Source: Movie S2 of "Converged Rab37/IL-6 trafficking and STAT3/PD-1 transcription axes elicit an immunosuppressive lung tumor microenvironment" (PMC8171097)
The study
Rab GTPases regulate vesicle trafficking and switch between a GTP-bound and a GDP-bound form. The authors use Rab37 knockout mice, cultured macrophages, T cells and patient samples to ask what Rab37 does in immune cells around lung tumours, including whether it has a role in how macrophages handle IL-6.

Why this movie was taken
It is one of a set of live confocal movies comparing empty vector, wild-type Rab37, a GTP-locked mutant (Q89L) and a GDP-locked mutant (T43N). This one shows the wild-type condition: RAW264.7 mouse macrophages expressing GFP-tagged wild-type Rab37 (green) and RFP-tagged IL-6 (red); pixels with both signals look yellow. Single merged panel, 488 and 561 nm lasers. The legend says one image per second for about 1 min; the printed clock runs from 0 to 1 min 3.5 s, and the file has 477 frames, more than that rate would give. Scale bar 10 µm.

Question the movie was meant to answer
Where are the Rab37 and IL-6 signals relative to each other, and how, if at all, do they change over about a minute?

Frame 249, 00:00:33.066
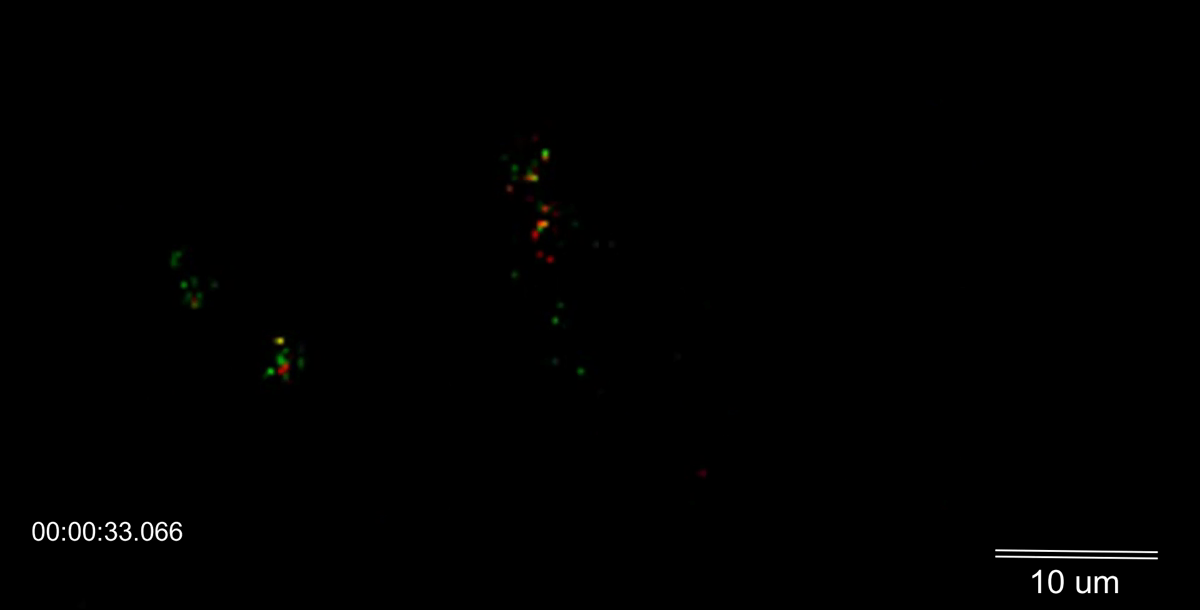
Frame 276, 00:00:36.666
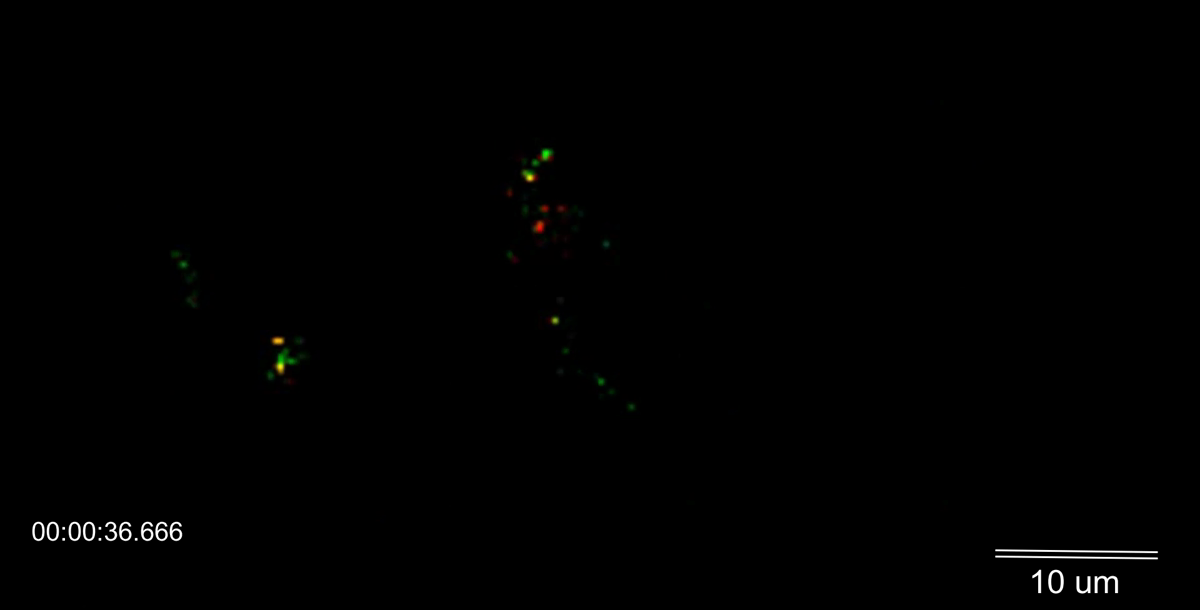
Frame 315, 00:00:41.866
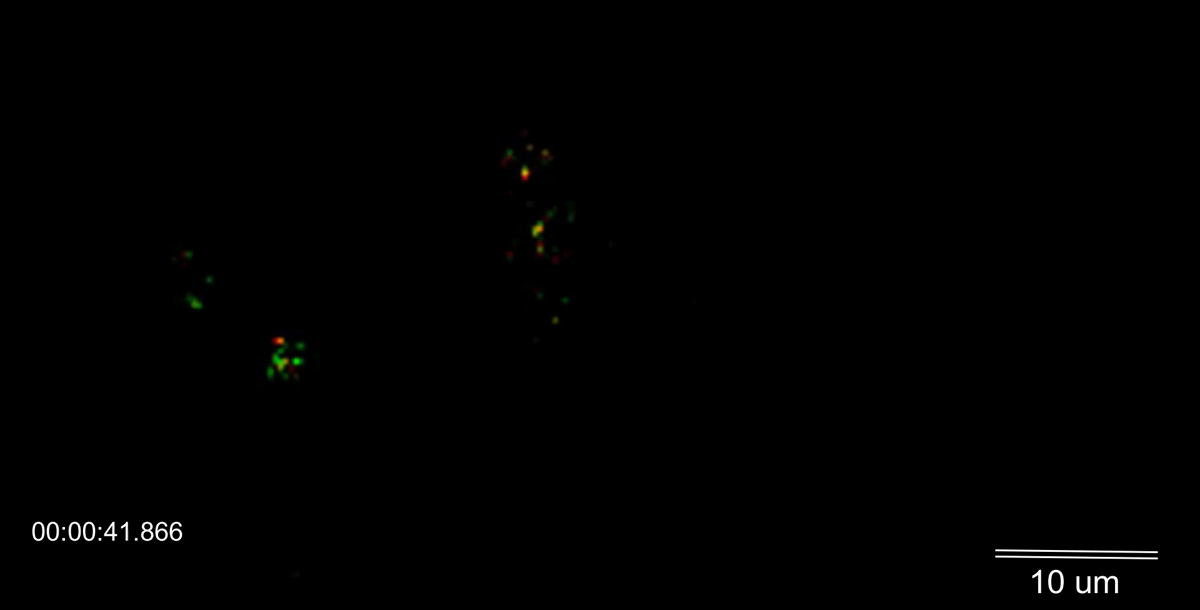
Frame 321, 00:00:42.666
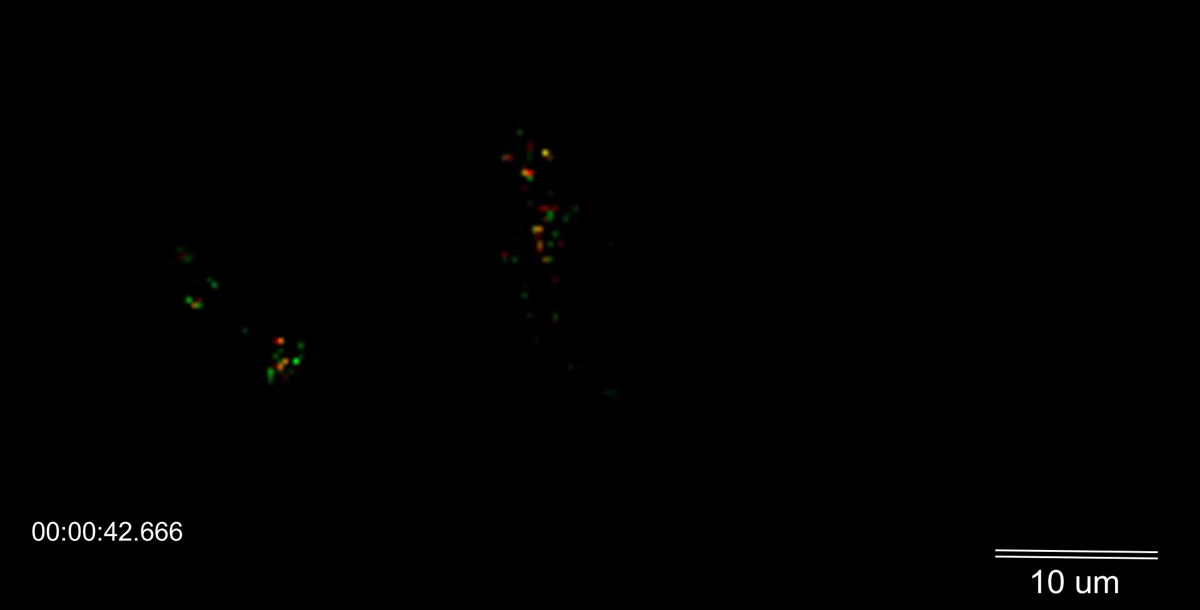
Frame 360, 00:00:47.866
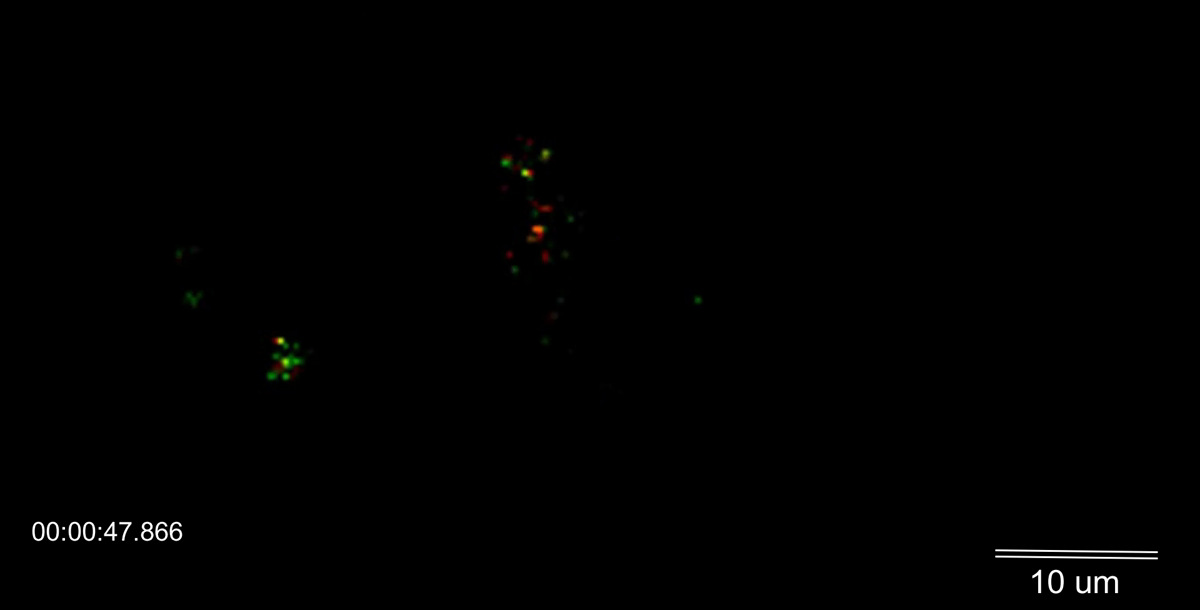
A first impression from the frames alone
Rab37 drains from a stationary IL-6 compartment over several images, then returns within a few seconds. Seen: the kymograph band stays in place but goes from balanced (about 34 s) to increasingly IL-6-rich by 40-45 s, then Rab37 more than doubles to restore a double-positive spot by 48 s. Most other sites flip within one image; this one changes progressively, which single-image noise would not produce. IL-6 holds up during the 36-42 s Rab37 loss, so defocus of the whole spot is a poor fit, and recovery excludes irreversible bleaching as the whole cause. Inference: net Rab37 extraction, perhaps after GTP hydrolysis, followed by re-recruitment or docking of a Rab37 vesicle. A neighbouring Rab37 vesicle sliding in depth could mimic it.

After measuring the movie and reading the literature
Apparent Rab37 refill fits two-scan image blending
A tiny spot seems to lose and regain its green Rab37 signal while its red IL-6 signal stays, but each picture behaves like a blend of two scans, the return fits one bright scan, and reshuffling the order of scans gives as many such events in all four movies tested.

First, what cannot be settled. The deciding test, unaveraged raw scans from many cells with wild-type and GTP-locked Rab37, cannot be run, and the shuffling test on this one spot is weak: it would detect a true lasting refill only 30% of the time.

The first reader proposed that a fixed IL-6 compartment lost its Rab37 over several seconds and quickly took it back. The colour change is there, at one spot in one movie: summed green falls from 11.8k to 3.2k between 37 and 42 s while red mostly holds, and green nearly doubles at 46.8-48 s. But the brighter pixel drops in two steps and then scatters, and the return lasts only two images (118 before, 209 during, 130 after).

Those two images are probably not independent. Isolated flashes off the cells last exactly two images in 53 of 86, 78 of 93, 82 of 130 and 264 of 269 cases, starting on even and odd images alike. Inside cells, all 349 unsaturated pixel traces fit a two-scan average better than their shuffled order, and their autocorrelation is close to scan noise averaged in twos. The averaging is inferred, not documented in the passages read; one-image flashes exist (16 of 86 in this movie) and speak against a perfect rule. With it, one bright scan explains the return at the main pixel, though whole-spot bounds are looser and overlap. This removes the argument that single-image noise could not last.

Shuffling scan order gives an equal or larger return in 50% of cases, or 20% on the summed spot. Similar events occur at 5 of 6 red sites here, 2 of 6 with vector, 11 of 20 in GTP-locked Q89L and 2 of 2 in T43N, against 5.7, 2.8, 14.4 and 1.6 expected from shuffling. A stricter rule gives 1 of 5, 0 of 4, 6 of 15 and 0 of 2. The first reader said the locked form should not drain; it shows such events, though numbers are one movie per form.

The slow green decline parallels a field-wide fall; its cause is untested. A passing Rab37 object remains possible. The plasmid name suggests GFP on the Rab's C-terminus, its membrane anchor, so membrane cycling may be poorly reported; this is inference.

The paper claims rounds of uptake and release but plots no such trace in Figure 2 or Figure S2. Rab release after hydrolysis is known for Rab3 (PMC1910611). No new biology is left.

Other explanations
A. A green object passes by or through the red spot for about one scan: about 12%. For: a cluster of changing green specks lies just below, and the green centre of mass is to the right at 46.8-48 s. Against: it was equally far right at 38.4 s without a return, no approach path is resolved, and spot and cluster green are uncorrelated (-0.13). B. Rab37 extraction after GTP hydrolysis, then re-recruitment: about 3%. For: red holds while green falls. Against: the gain lasts two images and fits one scan; Q89L shows similar events. The deciding test, unaveraged raw data with many cells of each form, cannot be run here. The construct is listed as pLenti-C-mRab37WT-mGFP; the name suggests GFP on the C-terminus, where Rabs are prenylated (established), so it may report membrane cycling poorly (inference). C. Focus change of the whole spot: about 5%. For: over the whole trace green and red at the spot co-vary modestly (0.37). Against: over 36-51.6 s they do not (about 0). No z-stack to test it. D. Irreversible bleaching alone cannot make the rebound, only the slow decline.

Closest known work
Nearest: PMC8171097 (source, opened): same movie, claims rounds of Rab37/IL-6 colocalisation and release; does not plot Rab37 loss and return at a fixed spot. PMC8690922 (passages opened): Rab37 and CHI3L1 in RAW264.7 cells by TIRF and confocal, moving yellow puncta; no loss-and-return trace in the passages read. PMC1910611 (passages opened): Rab3a in chromaffin cells; its introduction states Rab3 leaves vesicles on GTP hydrolysis and is recycled by GDI, the principle behind the first reader's idea, in another Rab. PMC12579954 (passages opened): IL-6-GFP exocytosis in dendritic cells by TIRF; Rab37 not in passages read. What is left as new: no biology; only the finding that the movies behave as two-scan averages.

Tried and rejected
Recursive filter with a long tail: rejected, flashes usually end sharply after two images. Each scan simply shown twice: rejected, flashes start on even and odd images alike (24/30, 41/39, 30/54, 139/130). Field-wide flicker as cause of the rebound: correlation with rest of field -0.05. The spot-specific tests and noise simulation in a check used the wrong native pixel column and were discarded, then repeated; its event counts do not depend on that column. Positive checks: reconstruction flags the joint loss of both colours at 52.8 s (red p below 0.0001, green 0.0004), and the autocorrelation test separates synthetic averaged from unaveraged noise. Movies S5-S6 not opened: green there is IL-6, so they cannot test this.

